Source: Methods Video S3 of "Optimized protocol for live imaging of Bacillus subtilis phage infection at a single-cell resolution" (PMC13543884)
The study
A methods paper on filming bacteria and phage particles together on agarose pads under a gas-permeable coverslip, without fixing the cells. It covers making the pads, staining the phage, co-inoculation and image correction.

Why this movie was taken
It is the example time-lapse after image processing. B. subtilis strain P9_B1 constitutively expressing mKate (red channel, shown magenta) was spotted next to phage Nf, 1:1 by volume, with the two drops slightly overlapping. Before mixing, the phage was stained with the DNA-binding dye SYBR Gold (green channel, shown cyan), treated with DNase and washed. Single panel, both channels merged; wide-field, 63x objective, 32 °C. One image every 3 min for about 16 h; the printed clock runs from 0 to 957 min. Scale bar 5 µm; field about 124 µm wide. Processing: flat-field correction, background subtraction, and subtraction of mKate cross-talk from the green channel. The correction was deliberately lenient because the phage signal is weak. The pad medium (LB or M9) is not stated for this movie.

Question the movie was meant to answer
What happens over time to the bacteria, and to the stained-phage signal, when the two are placed together on a pad?

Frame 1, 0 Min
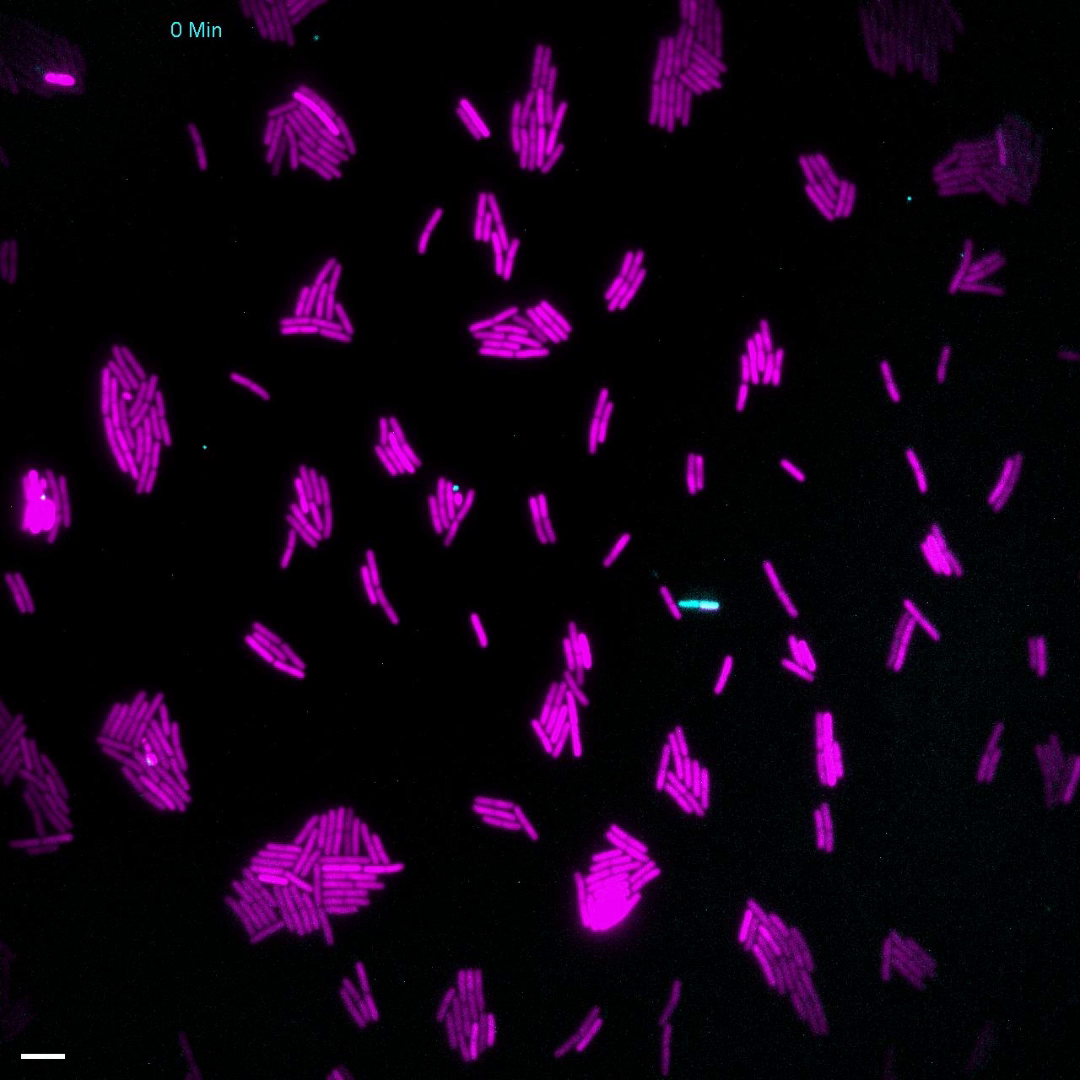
The system is a lytic phage and its host meeting on a solid surface. *B. subtilis* grows as rods that elongate, divide and remain side by side, so each founder builds a flat microcolony; mKate fills the cytoplasm, marking cells that keep their contents. Nf belongs to the φ29-like phages, which in other work bind wall teichoic acid, inject a roughly 19-kb DNA, replicate it, then release progeny with a holin and endolysin. Lysis should therefore empty a cell of mKate. SYBR Gold marks only the input phage DNA, because progeny are made without dye. The movie tests whether growth or phage spread wins.

At 0 min the host population looks largely intact: single rods and pairs lie among ordered microcolonies of up to several dozen cells, so growth probably began before imaging. mKate varies between cells, and the brightest clumps may be stacked cells. Stained phage are sparse, perhaps the few isolated puncta, which could also be aggregates. One punctum touches a microcolony beside a small rounded body, but contact does not prove infection. One rod pair is filled with green signal, far more than one injected genome could supply; probably it is damaged and has taken up free dye. Widespread lysis is not evident.

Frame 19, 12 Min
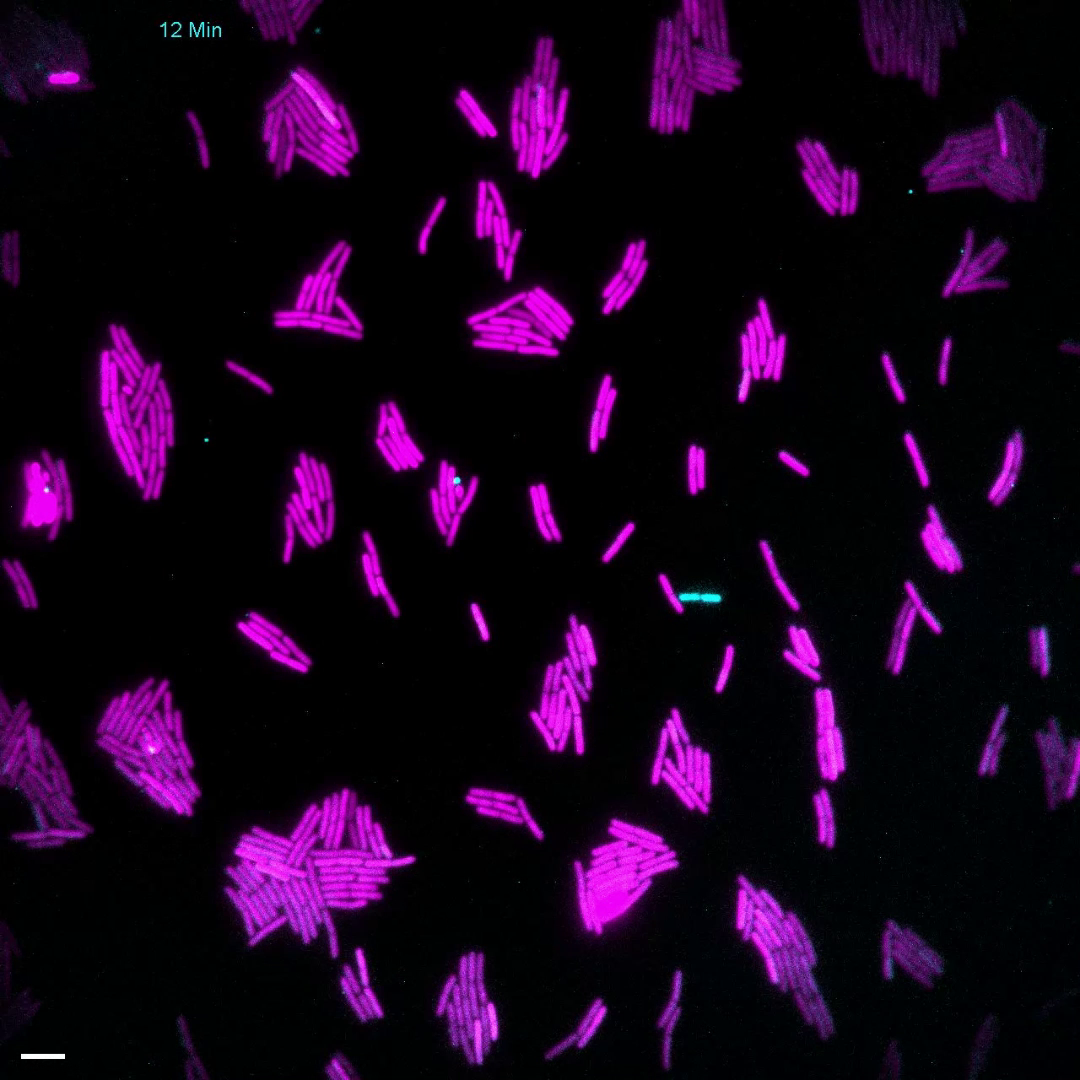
The bacteria are winning this first stretch. Rods in single file and in microcolonies have lengthened by roughly 20 to 30%, and neighbours push one another outward as they insert new wall along their sides. That pace suggests a doubling time of about 40 min. No cell clearly empties of mKate, so no lysis is visible; infections could still be at an early, silent stage.

The heavily stained pair behaves differently: it has not lengthened, its remaining mKate signal has faded, and its dye now sits in separate blocks, perhaps condensed chromosomes. This strengthens the reading of dead or permeable cells. The isolated puncta stay put, as does the one beside the rounded body, whose microcolony keeps growing.

Many intact cells gain a diffuse green signal. It rises about fourfold around the large lower colonies and right-hand chains but less than twofold among the upper left colonies, although their mKate is just as strong. That gradient fits free dye reaching living cells from the phage side better than mKate cross-talk; in other work SYBR Gold enters live human cells (PMC6143240). A processing effect is not excluded, and a whole-cell signal cannot be read as injected phage DNA.

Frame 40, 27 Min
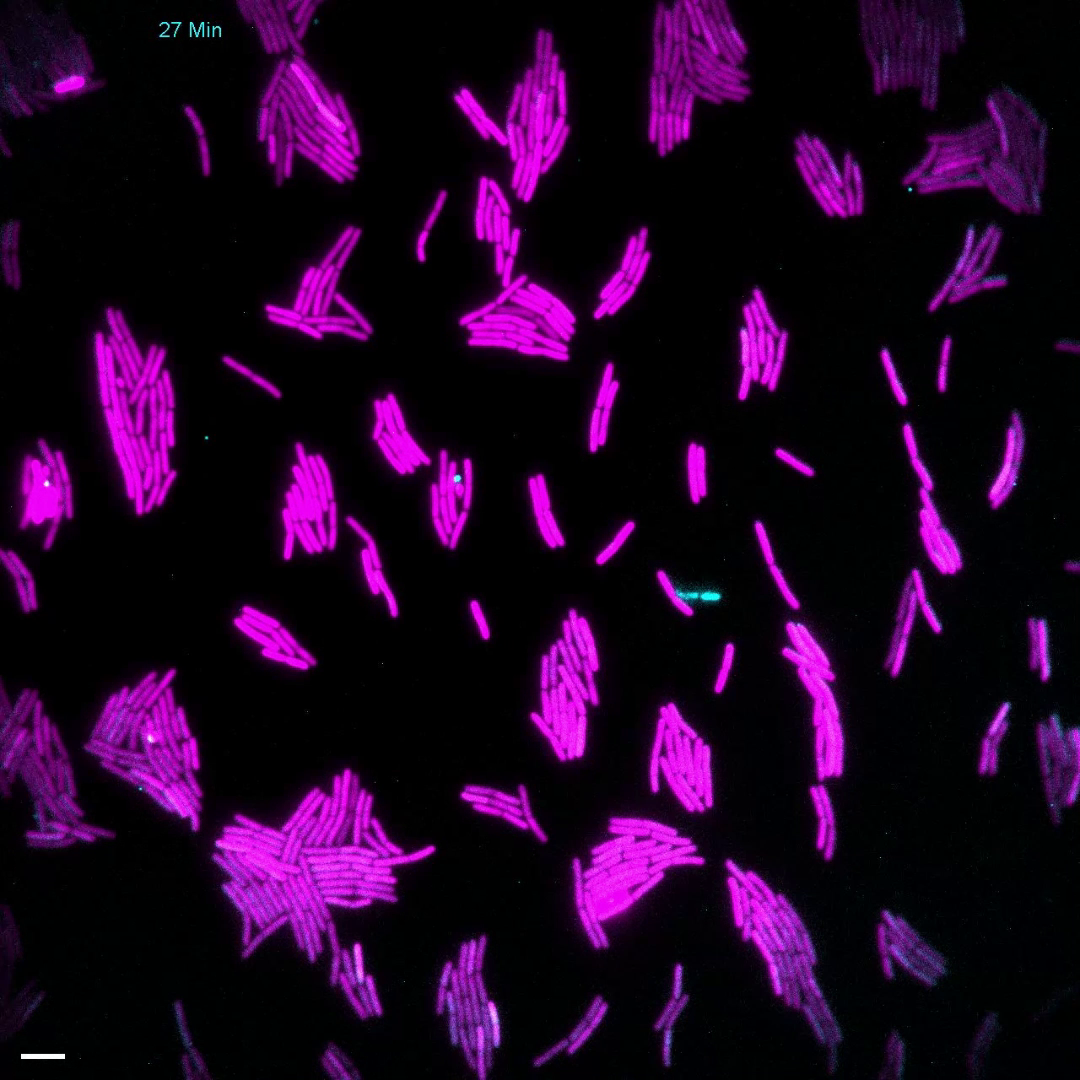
Host growth still outpaces killing, and expansion now carries cells into phage. Many rods have lengthened by another 20 to 30% and neighbouring microcolonies begin to touch, but a few isolated rods have barely elongated. These could be infected, dormant or damaged; growth arrest alone cannot say. No mKate-filled cell visibly empties. One green punctum stays put while the edge of a growing microcolony reaches it. If it is a virion or phage aggregate, the host's growth makes the contact; infection is not yet shown.

The heavily stained pair now breaks down. From about 18 min, one half loses its compact blocks and becomes a diffuse haze, while the other keeps its stained mass. Its envelope probably failed and let chromosomal DNA spread, perhaps through autolysins. The adjoining mKate-filled rod stays intact.

The diffuse green signal in intact cells holds near the level reached by 12 min, still strongest around the lower and right-hand colonies. A stable, graded signal fits dye taken up by living cells, and argues against flicker in the cross-talk correction.

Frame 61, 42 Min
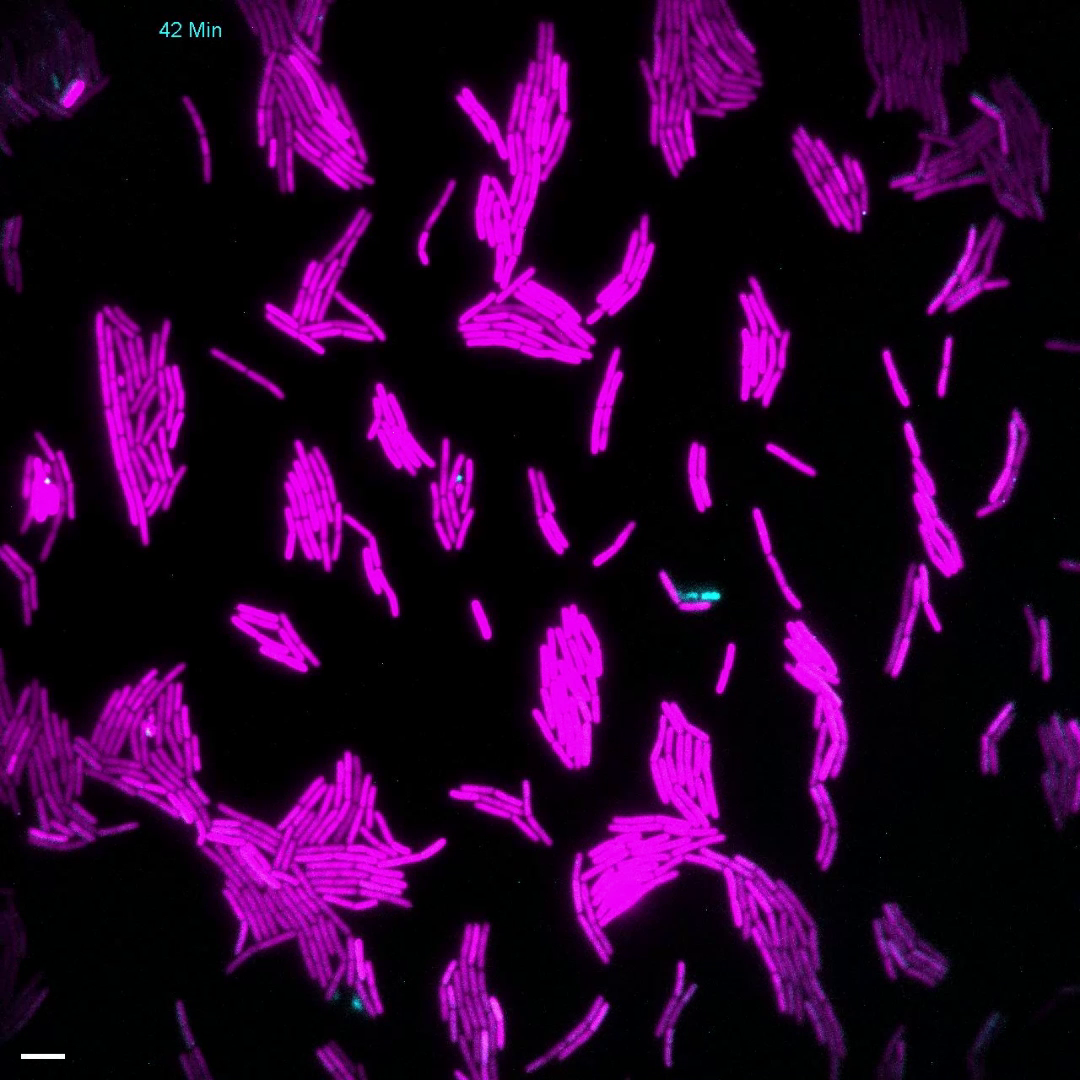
Host growth still dominates, and microcolonies are now joining. Chains and colony edges lengthen until they bridge the gaps, and neighbours slide and buckle where they meet. Each merger creates cell-to-cell contacts that could later help progeny phage spread. A few isolated rods remain nearly static, their mKate retained.

The first clear lysis of an mKate-filled cell now occurs. In the small group below the fan-shaped colony, an outer rod is full of mKate at 33 min; at 36 min its mKate is gone and a rod-length trace of dye holds two bright foci, probably its chromosomes, which blur into haze by 42 min. Early Nf lysis or autolysis could do this. The rod beside the heavily stained pair instead divides, and one daughter pivots to lie against the dead cells, viable despite contact with released DNA.

Stained puncta do not report injection here. One fades out in open pad by 33 min without touching a cell; another sits at a colony edge until 39 min, then a similar spot appears about 6 µm away, so it probably moved. The diffuse green signal in living cells falls by more than half, probably through dilution, efflux or bleaching.

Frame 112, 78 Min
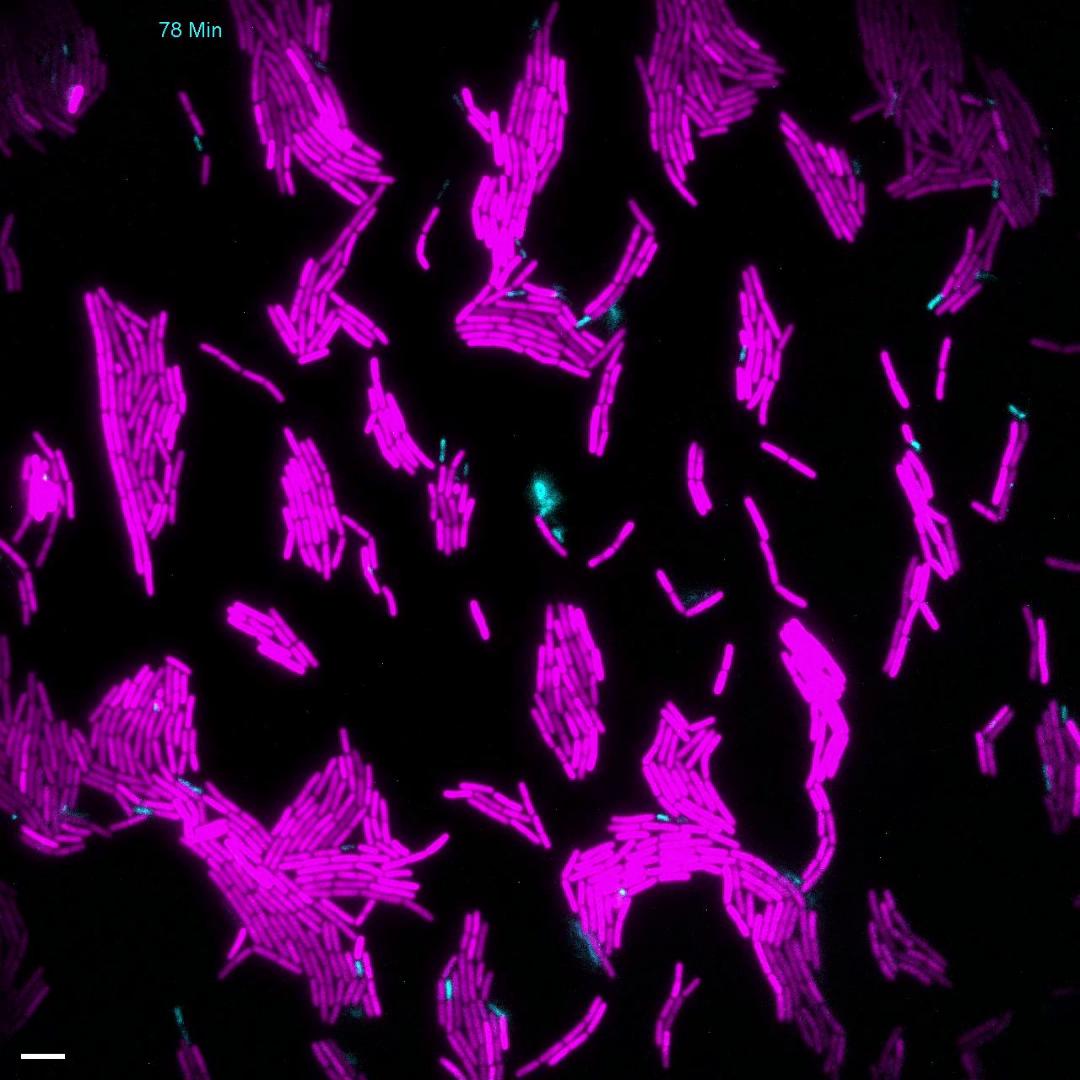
Lysis now spreads across the field, while host growth slows sharply. The area of mKate-filled cells grows by only about 8% from 42 to 54 min and is nearly flat by 72 min, so the slowdown precedes most visible deaths; silent infection or pad conditions could cause it. From about 54 min, single rods at scattered sites gain bright dye and lose mKate, and by 78 min more than twenty such sites mark chains and colony edges. In one isolated group, dye fills part of a cell by 63 min and brightens while mKate remains nearby; between 72 and 75 min it bursts into a DNA-like cloud and most of the group's mKate disappears at once. The envelope probably becomes permeable first, letting leftover dye reach host and phage DNA, then ruptures. Enzymes released by that burst may have felled the touching neighbours.

The timing fits holin–endolysin lysis after early Nf infection, and scattered victims beside intact neighbours suggest independent input infections rather than spread from one focus. Autolysis or light damage remains possible.

Correction: SYBR Gold here does not report only input phage; most new signal probably marks DNA exposed in dying cells.

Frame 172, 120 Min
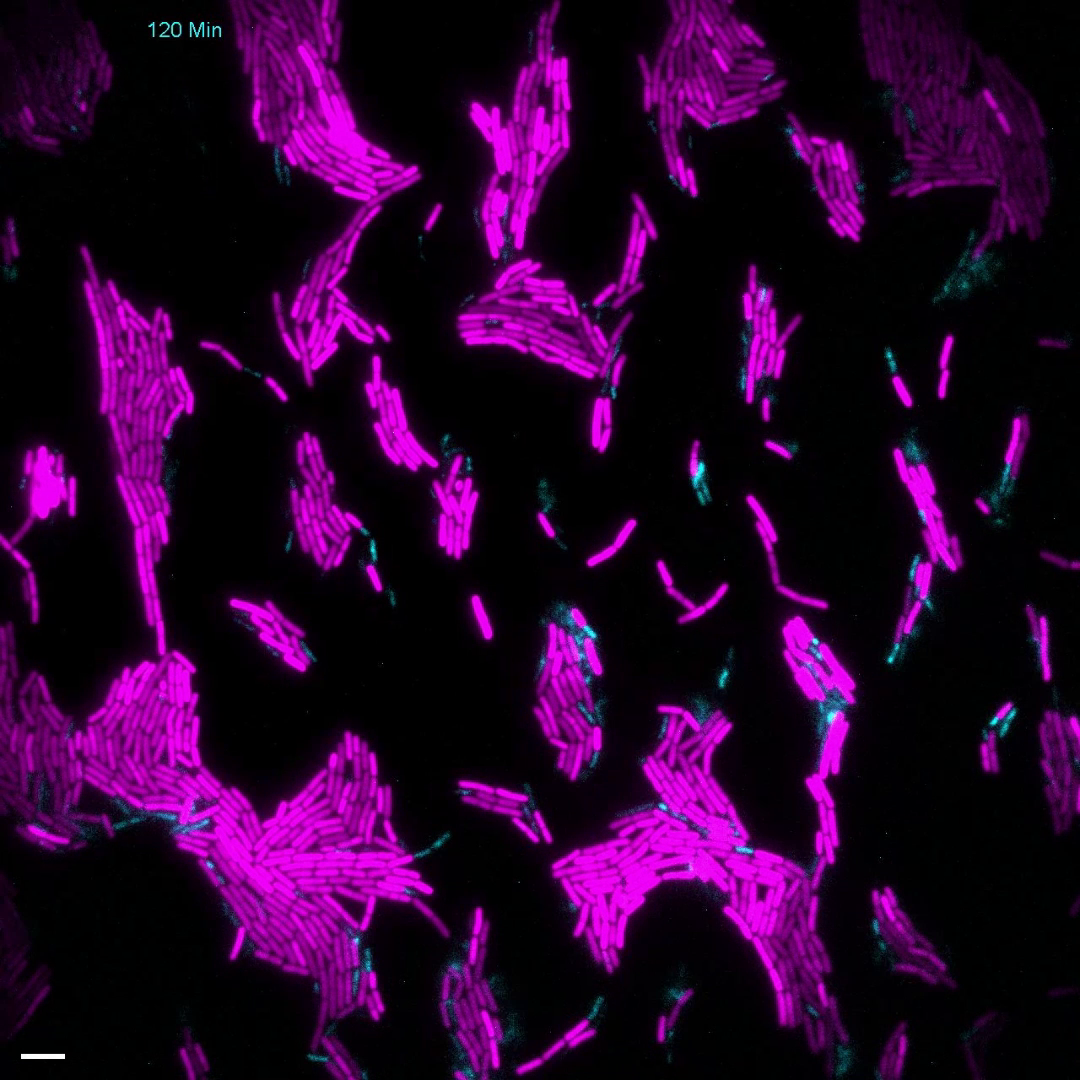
Lysis now overtakes growth in the small groups, and it starts at their margins. In the central microcolony, two end cells fill with dye by 84 min and burst into haze around 105 min. Cells along the adjoining flank follow by 111 min. Progeny phage may be infecting neighbours, but staggered infections by input phage fit at least as well.

The loss is lopsided. Small right-hand groups have lost about a quarter of their mKate-filled area since 78 min, while the left-hand and fan-shaped colonies have lost almost none. That is the side where living cells first took up most dye, so it may have received more of the phage drop.

Some dead cells remain dyed ghosts for over 30 min, so the wall can outlast membrane failure. Others leave gaps in mKate with little dye, probably because free SYBR Gold is limiting, so dye undercounts deaths. Released-DNA clouds fade through dispersal, nuclease action or bleaching.

Survival is patchy: beside the cloud seen at 78 min one of two linked rods is lost by 120 min, whereas all daughters beside the originally stained pair persist and divide, although one dims briefly near 96 min. Growth has not stopped everywhere; one tall colony lengthens by roughly a third.

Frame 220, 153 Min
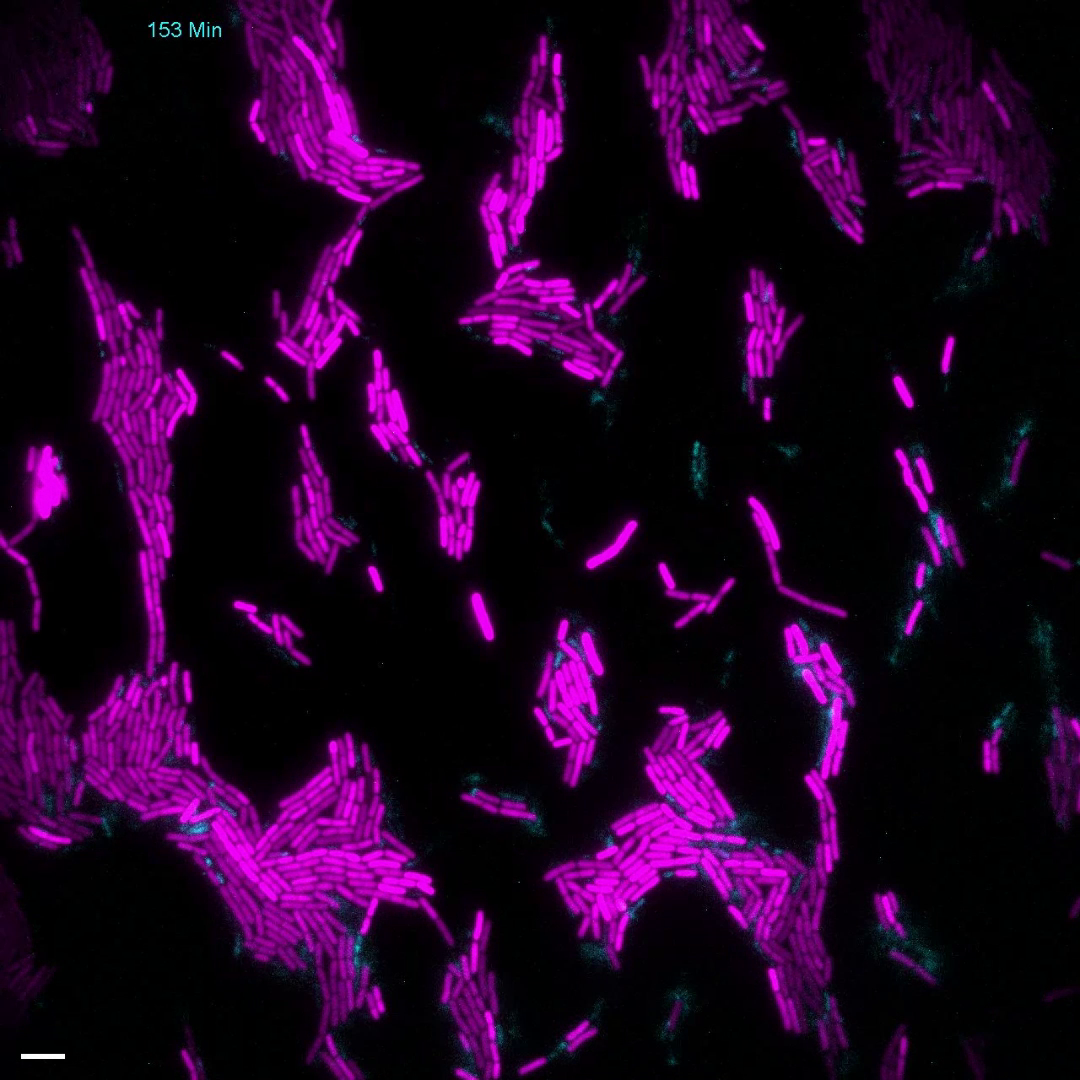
Lysis now exceeds growth in most groups, and it is eating into the large colonies. The tall colony loses cells along its free flank, while dark gaps open between rods in the arched and upper colonies. Remaining neighbours tilt or separate as lost cells stop supporting the packed files. Small groups thin cell by cell: one loses several rods between 120 and 135 min, and the last rod beside the early DNA cloud becomes a faint dyed ghost by about 147 min. The right-hand groups fare worst, having lost about half their peak mKate-filled area, whereas the fan-shaped colony has lost little.

Dyed deaths have accumulated since the first wave without a gap between rounds. Infection by unstained progeny is now plausible, but timing alone cannot separate it from late input infections or autolysis. Dyed ghosts and DNA clouds fade, and many new losses leave little green signal, supporting dye shortage.

One stalled isolated rod lengthens slowly again, from about 5.3 to 6.2 µm since 96 min. It also looks broader, as do several bright neighbours, but their mKate is at the display ceiling, so pigment build-up or focus could widen them without a change of wall. Packing in large colonies probably delayed killing rather than preventing it.

